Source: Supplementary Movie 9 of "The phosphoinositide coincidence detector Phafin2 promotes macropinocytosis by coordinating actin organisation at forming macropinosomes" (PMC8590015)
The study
The authors examine Phafin2, a protein with PH and FYVE lipid-binding domains, in cultured human cells. They use live imaging, mutants and CRISPR knockout to ask what it does in macropinocytosis, the actin-dependent uptake of extracellular fluid into large vesicles formed from membrane ruffles.

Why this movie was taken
To compare macropinocytosis in hTERT-RPE1 cells with and without Phafin2. Left panel: wild type (WT). Right panel: Phafin2 knockout (Phafin2 -/-). Green is GFP-2xFYVE, a probe for the lipid PtdIns3P, used here to label macropinosomes at the endosomal stage. Red is Lifeact-SNAP (stained with a SiR647 SNAP dye), which binds actin filaments and is used to show membrane ruffles. Cells were stimulated with hepatocyte growth factor (HGF, 50 ng/ml) to increase macropinocytosis, and ruffling cells were chosen. Images are deconvolved, one every 30 s for 20 min (printed clock 0 to 1200 s). No scale bar is visible in the frames seen.

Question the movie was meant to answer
How do the 2xFYVE-positive vesicles (their formation, number and size) and the actin ruffles behave over 20 min in each genotype?

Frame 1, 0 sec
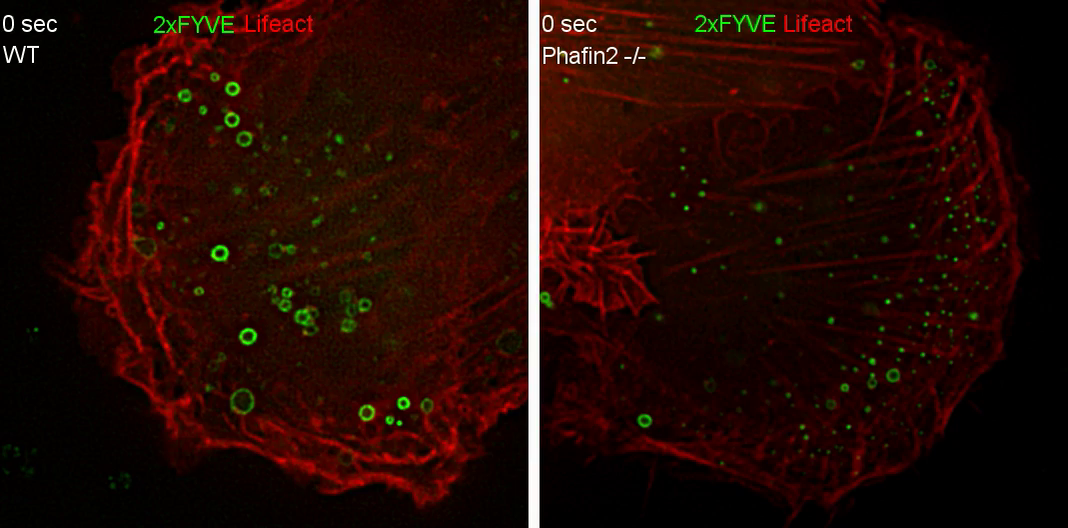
HGF drives these epithelial cells to push actin-rich membrane sheets from their margins. In macropinocytosis generally, such ruffles fold back and close around extracellular fluid, and the new vacuole must then shed or pass through the cortical actin before it matures. Class III PI3-kinase, Vps34, makes PtdIns3P on the maturing membrane, and GFP-2xFYVE binds it, so a labelled ring marks a fluid-filled vesicle that has reached the endosomal stage. Phafin2 can bind phosphoinositides through its PH and FYVE domains; comparing the two genotypes asks whether its loss impairs ruffling itself or a later step between cup and endosome.

Both cells already ruffle. In the wild-type cell, Lifeact marks stacked, folded ridges along the margin, and many PtdIns3P-positive vesicles with clear lumens lie from just behind them to deeper in the cytoplasm. One faint, slightly angular ring touches the inner actin ridge and is probably a young macropinosome just acquiring PtdIns3P. The knockout cell also has marginal actin ridges and stress fibres. A patch of spiky actin lies away from its outer edge, against a region about twice as bright in Lifeact; it could be a dorsal ruffle or the edge of an overlapping neighbour. Its PtdIns3P sits mostly on small puncta, probably ordinary early endosomes, with only a few large rings. Vps34 output therefore persists without Phafin2, but one frame cannot separate fewer formation events from faster loss.

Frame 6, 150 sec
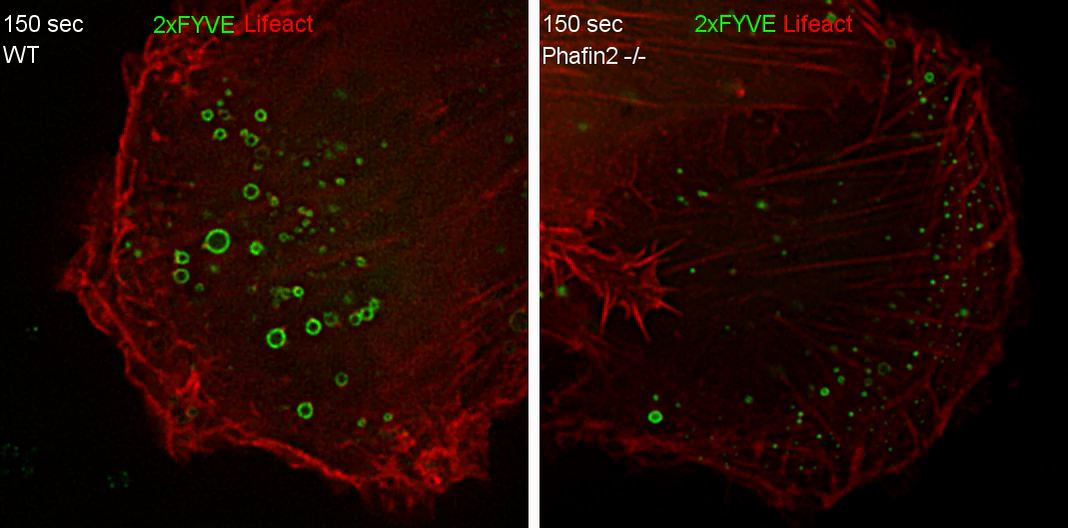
The wild-type cell carries new macropinosomes through to the endosomal stage. The faint, angular vacuole against the inner actin ridge has rounded up and moved inward, and its PtdIns3P signal rises slowly at first, then climbs about fourfold between 60 and 120 s, which supports the earlier reading of it as a young macropinosome. At 120 s its rim is drawn into Lifeact-positive points, perhaps tubule bases, since macropinosomes of this cell type tubulate from actin-rich spots (PMC8325962). A second large vacuole nearer the lower margin also travels inward and narrows, but its signal alternates between dim and brighter before it is strong at 120 s, so part of that last jump is probably focus. Vps34 activity probably builds on each membrane once it clears the cortical actin, perhaps helped by fusion with early endosomes. Smaller rings also appear behind the remodelling ruffles, so supply continues.

The knockout's interior actin patch keeps reshaping into spiky projections, so actin assembly remains active. Its lower large ring persists and small puncta still line the margin, but no comparable large vacuole is seen maturing. This suggests a shortfall between ruffling and the endosomal stage, though vacuoles lost before acquiring PtdIns3P would escape this probe.

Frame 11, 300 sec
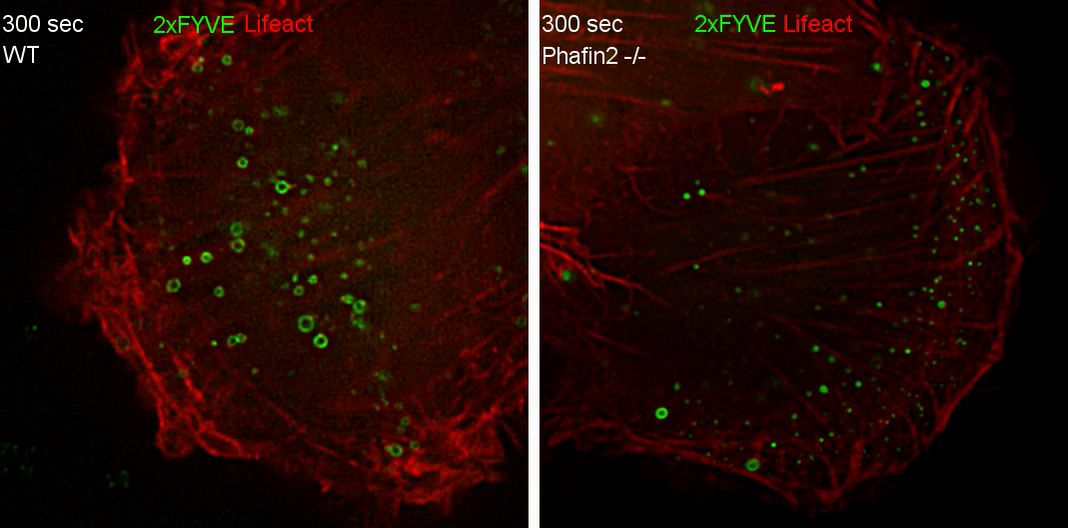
The wild-type cell keeps feeding newly closed vacuoles into its PtdIns3P-positive pool. Two faint rings among the lower-left ruffles leave the actin ridge together, gain PtdIns3P by about 210 to 240 s and reach the cytoplasm behind it by 300 s. Another sizeable ring emerges in the actin-rich lower ruffle. Older macropinosomes turn over too: the largest loses about a quarter of its width between 150 and 210 s while its rim stays strongly labelled, and only dims at 270 s. Narrowing without loss of PtdIns3P fits fluid and membrane leaving as it matures, as in other cells; the later dimming may be focus. Neighbouring rings touch, but fusion cannot be established.

In the knockout, the spiky interior actin patch withdraws into a few thin strands without releasing an obvious large vacuole. Yet a faint ring at its lower margin becomes strongly PtdIns3P-positive by 300 s. This qualifies the earlier impression of no maturing vacuole: without Phafin2, arrival at the endosomal stage looks rarer rather than blocked, while marginal ruffles and puncta persist.

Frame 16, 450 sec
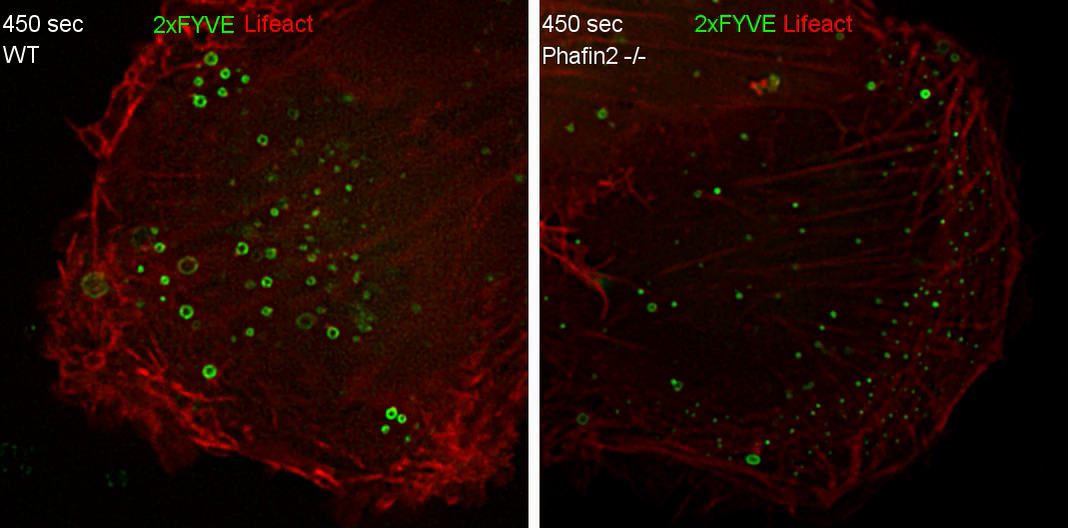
The wild-type cell now shows more of the passage from ruffle to endosome. Actin at its left margin folds into several closed loops at 360 s, and faint PtdIns3P-positive rings lie among the same ruffles by 390 s, though no loop can be tied to one ring. Another vacuole, barely labelled inside the lower ridge at 360 to 390 s, emerges and is strongly positive by 450 s. One large ring in the ruffle carries Lifeact and 2xFYVE together, so my earlier wording needs correcting: PtdIns3P can begin to build before a vacuole clears the actin, then rises afterwards. Two adjoining rings occupied that site at 420 s, so they may have fused. More rings also gather behind the upper margin.

The knockout still remodels its ruffles, yet adds only a few small or faint rings, one beside a persistent actin clump. Its inner ring moves deeper, narrows by about a quarter and dims, probably by maturation or defocus. The lower-margin ring that matured by 300 s persists at about the size the inner ring had, so turnover continues on a small scale.

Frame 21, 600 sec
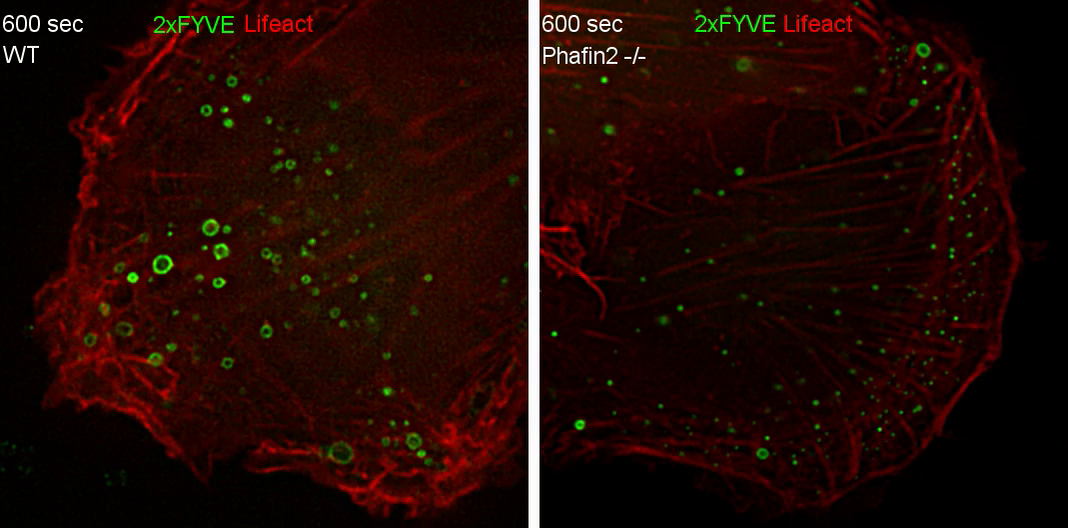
The wild-type cell completes the passage of two large vacuoles from actin-rich periphery to endosome. The ring that carried both Lifeact and 2xFYVE threads inward through the remodelling ruffle, looks squeezed between actin strands at 480 s, reaches the inner ridge by 510 s and then brightens steeply to 570 s. A faint neighbour already behind the ridge brightens sharply over the same 510 to 540 s step. Nearby rings do not all brighten, so this probably reflects rapid PtdIns3P build-up on young membranes, although focus can contribute. Both rings are narrower by 600 s, as expected if they lose fluid and membrane. Fresh, weakly labelled rings meanwhile appear within the left ruffles and, by 600 s, a large one at the lower margin, so formation outpaces any visible exhaustion.

The knockout also matures vacuoles: faint rings at its lower and upper margins gain PtdIns3P. These remain few and modest in size beside persistent actin and puncta, supporting reduced supply rather than a complete block.

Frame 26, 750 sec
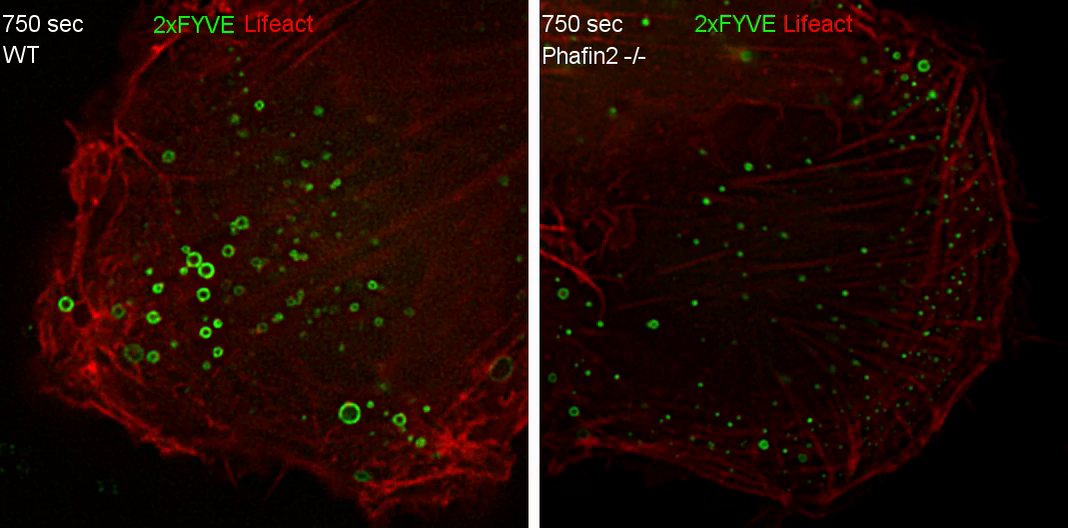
The wild-type cell delivers another cohort of macropinosomes to the endosomal stage. Several faint rings in the left ruffles at 600 s move inward, are already gaining PtdIns3P by 630 s and join a cluster of bright rings behind the actin. The large vacuole from the lower margin moves inward while its PtdIns3P climbs steadily, about threefold between 600 and 750 s, so here the lipid accumulates over minutes rather than in one step. Another ring brightens between 690 and 750 s while still outside the inner actin ridge. So inward passage and PtdIns3P build-up are usually coupled, but crossing that ridge is not required. Dark, actin-bordered vacuoles in the lower-right and left ruffles gain faint 2xFYVE rims, by about 660 s and 720 s respectively, consistent with the vacuole existing before Vps34 product accumulates.

The knockout keeps its marginal actin, interior strands and puncta, and a few small rings appear nearer the interior, but no comparable large vacuole matures. One lower ring dims, brightens and dims again, probably through focus, so single-frame jumps deserve caution. At 750 s a faint, wider ring appears in the actin just outside it, probably a young macropinosome.

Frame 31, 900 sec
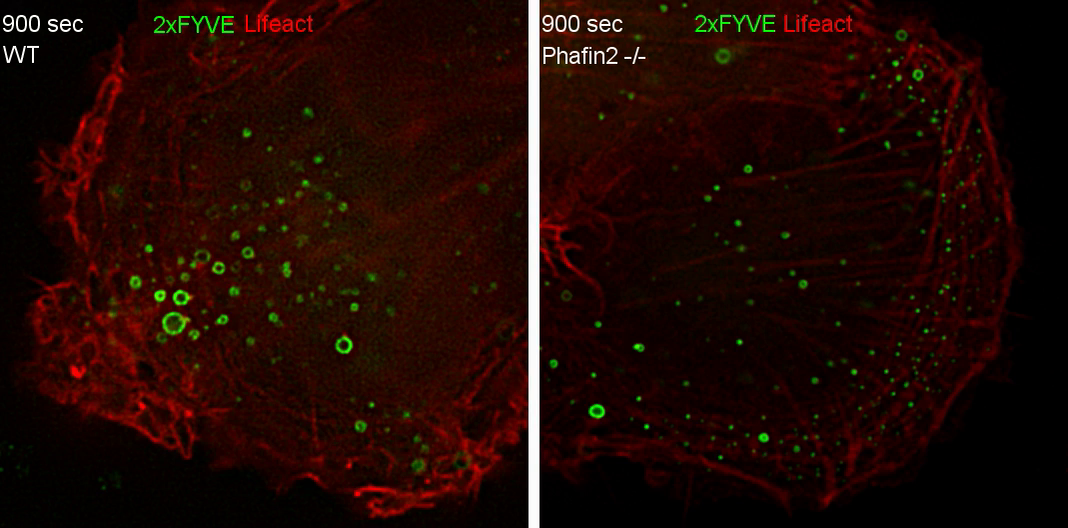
The wild-type cell carries a large macropinosome through PtdIns3P build-up: a weakly labelled vacuole behind the left ruffles at 750 s moves inward and brightens steadily, nearly fourfold by 870 s. By 900 s it is wider and a faint neighbour is gone, so homotypic fusion is possible but unproven. A ring already bright in the outer ruffle crosses the actin ridge, dims from 810 s, then is bright again at 900 s, probably a focus change, since its inward movement is steady. The large lower vacuole travels deeper and narrows, consistent with fluid and membrane loss. The vacuole among the lower-right actin bundles slides along them, stays dim and is barely evident at 900 s, so early labelling does not guarantee prompt maturation. Nearby, a dark vacuole opens in the lower ruffle at 870 s and has a faint rim by 900 s. Dense, looping actin renews at the left margin.

The knockout probably fuses two vacuoles near its lower margin. A small bright ring and a wider faint one touch at 780 s and give way at 810 s to a single wider ring of intermediate brightness, which becomes strongly PtdIns3P-positive by 900 s. Maturation and probably fusion therefore remain possible without Phafin2, and rarity is still the clearer difference.

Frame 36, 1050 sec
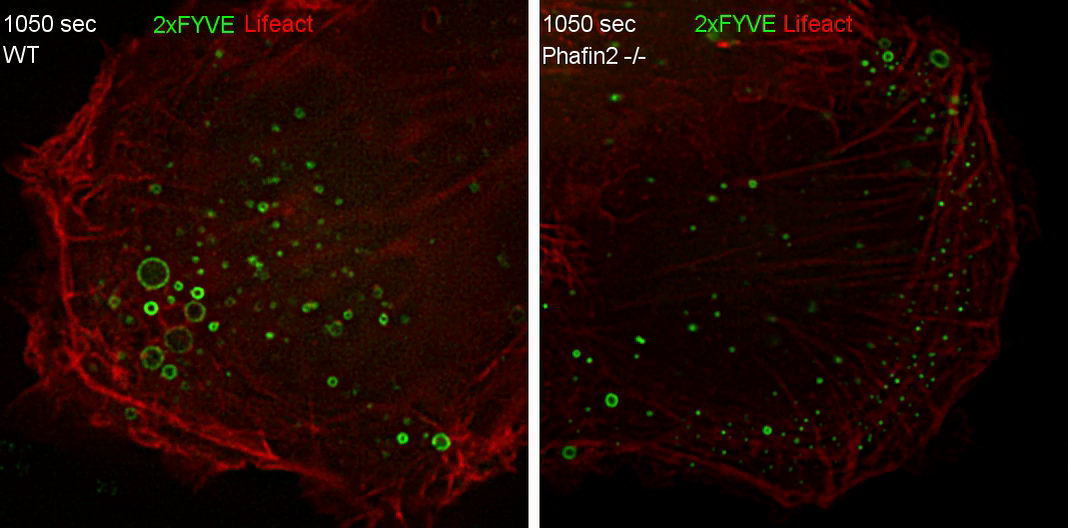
The wild-type cell turns its looping left ruffles into another cohort of macropinosomes. By 990 s two dark, actin-bordered vacuoles lie just inside the margin; one gains a faint mixed Lifeact and 2xFYVE rim at 1020 s and a clear PtdIns3P ring by 1050 s, and the second follows about 30 s behind. This supports actin-coated vacuoles forming before detectable PtdIns3P. Two smaller rings, faint within the ruffle at 960 s, also move inward and brighten, while the actin flattens into smoother marginal bands. The large earlier ring widens by about a quarter at 930 s as its rim dims almost threefold, as fusion with a less labelled vacuole would do, then brightens to 1020 s; the dim ring in its place at 1050 s is likelier defocus or replacement than PtdIns3P loss. The young vacuole in the lower ruffle becomes strongly positive by 990 s, whereas the separate one among the nearby actin bundles stays dim.

In the knockout, a vacuole forms at the upper margin: a barely visible outline at 990 s gains a faint rim at 1020 s and a clear PtdIns3P ring by 1050 s, on the wild-type schedule and as wide as many wild-type macropinosomes. It comes singly, not in a cohort, beside more modest rings.

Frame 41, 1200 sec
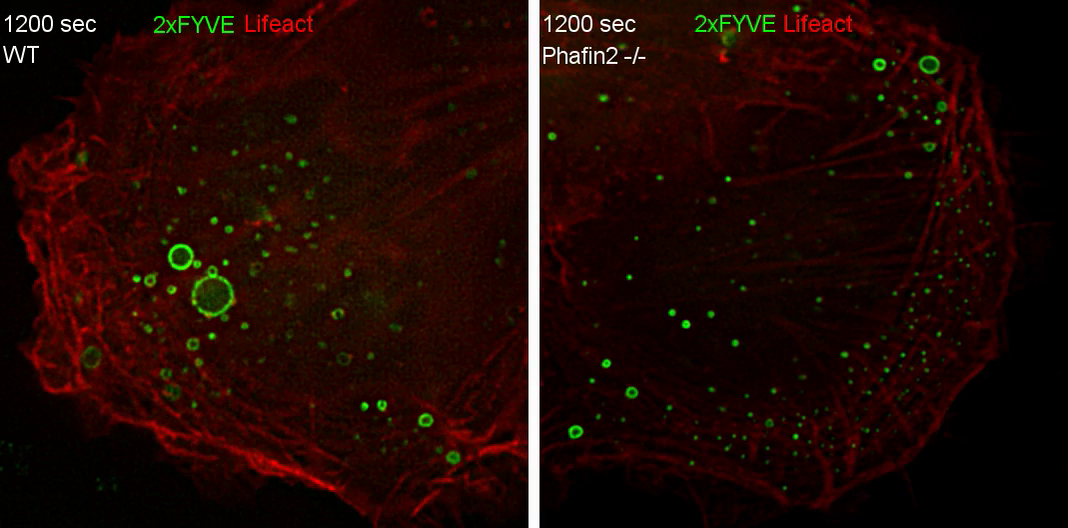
The wild-type cell now enlarges a macropinosome, most likely by stepwise fusion. Two neighbouring rings at 1080 s, one bright and one still gaining PtdIns3P, give way to one lobed vacuole at 1110 s, which is round by 1140 s. A weakly labelled vacuole of unclear origin then lies against it and is gone by 1170 s, just as the main ring widens to about the volume the two would have together. This is stronger evidence for homotypic fusion than the earlier contacts, though overlap in depth remains possible. The product is already narrower and brighter at 1200 s, and another large ring brightens to 1110 s, then narrows while staying bright, consistent with fluid and membrane loss. The margin ruffles anew: an actin-ringed loop at 1110 to 1140 s is followed slightly inward by a dark vacuole at 1170 s with a faint 2xFYVE ring at 1200 s, probably the same vacuole.

The knockout's new upper-margin vacuole fills with PtdIns3P to 1140 s, when two short 2xFYVE-positive points project from it, perhaps tubules, and is round again at 1200 s. It does not grow like the wild-type one. Across this single pair, losing Phafin2 leaves Vps34 output and some maturation and marginal actin, while fewer, generally smaller macropinosomes reach the endosomal stage.

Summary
HGF-stimulated cells fold actin-rich ruffles around extracellular fluid, and the resulting vacuoles move inward and acquire PtdIns3P, reported by 2xFYVE. The wild-type cell repeats this throughout. Faint rings at the ruffles become strongly labelled by 60-120 s, 210-300 s, 510-570 s and 630-750 s, and two actin-bordered vacuoles at 990 s become PtdIns3P-positive by about 1050-1080 s. Labelling can begin among actin but usually strengthens as the vacuole moves inward. Older rings narrow while still bright, probably by losing fluid and membrane, while likely fusion from 1080 to 1170 s helps produce the largest vacuole, widest at 1170 s.

The knockout keeps marginal actin, stress fibres and many PtdIns3P-positive puncta, while its spiky interior patch, possibly part of an overlapping cell, shrinks to strands by 300 s. Modest rings still mature, near 300, 600 and 900 s. The 900 s one probably arose by fusion at about 810 s, and one sizeable vacuole forms at the upper margin from 990 s and fills with PtdIns3P by 1110-1140 s. Its margin stays smoother, with fewer folded loops.

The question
Partly. Over the whole movie and similar visible cell areas, the wild-type cell shows about ten times as many large rings (wider than 3% of the panel; about 4.4 against 0.4 per frame) and about two and a half times as many mid-sized or larger ones, while the knockout has about twice as many puncta. Large vacuoles are thus rare, not absent, without Phafin2. Its margin also moves about 30% less per frame and looks less folded, so reduced cup formation could contribute alongside failure between cup and endosome. Vacuoles lost before gaining PtdIns3P are unseen here; in the study's membrane-labelled companion recording of a knockout cell, a large vacuole collapses within about 20 s without ever gaining a 2xFYVE rim, so such loss does occur. One cell per genotype, in one focal plane and without rescue, cannot establish how large the defect is or that Phafin2 loss causes it.

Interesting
First, PtdIns3P usually builds over about two minutes rather than switching on: well-followed wild-type rings rise steadily from 480-570, 600-750, 750-870 and 990-1110 s, and the knockout's upper-margin vacuole follows a similar course. Isolated jumps (90-120, 510-540 s) are partly focus. Loss of Phafin2 may therefore spare Vps34 kinetics on vacuoles that survive. Confidence is moderate; fast volumetric imaging with Rab5 and Vps34 markers would test it.

Second, probable fusions share a pattern: a bright and a faint vacuole become one wider ring of intermediate brightness that then brightens (knockout 780-900 s), as if PtdIns3P were diluted and replenished. In other cells, blocking PtdIns3P synthesis prevents homotypic macropinosome fusion (PMC4179697). The giant wild-type vacuole at 1200 s also has a beaded rim with small rings close by, which could be docked endosomes, tubules or lipid domains. Confidence is low to moderate; super-resolution imaging with EEA1 and sorting nexins could separate them.

Third, the knockout margin holds dense PtdIns3P-positive puncta throughout, fewer in the wild type. They may be ordinary early endosomes, or small remnants of failed macropinosomes. The contrast is clear in this pair, but its link to Phafin2 is uncertain. Large-dextran and transferrin pulses across many cells, with Phafin2 rescue, would test this.

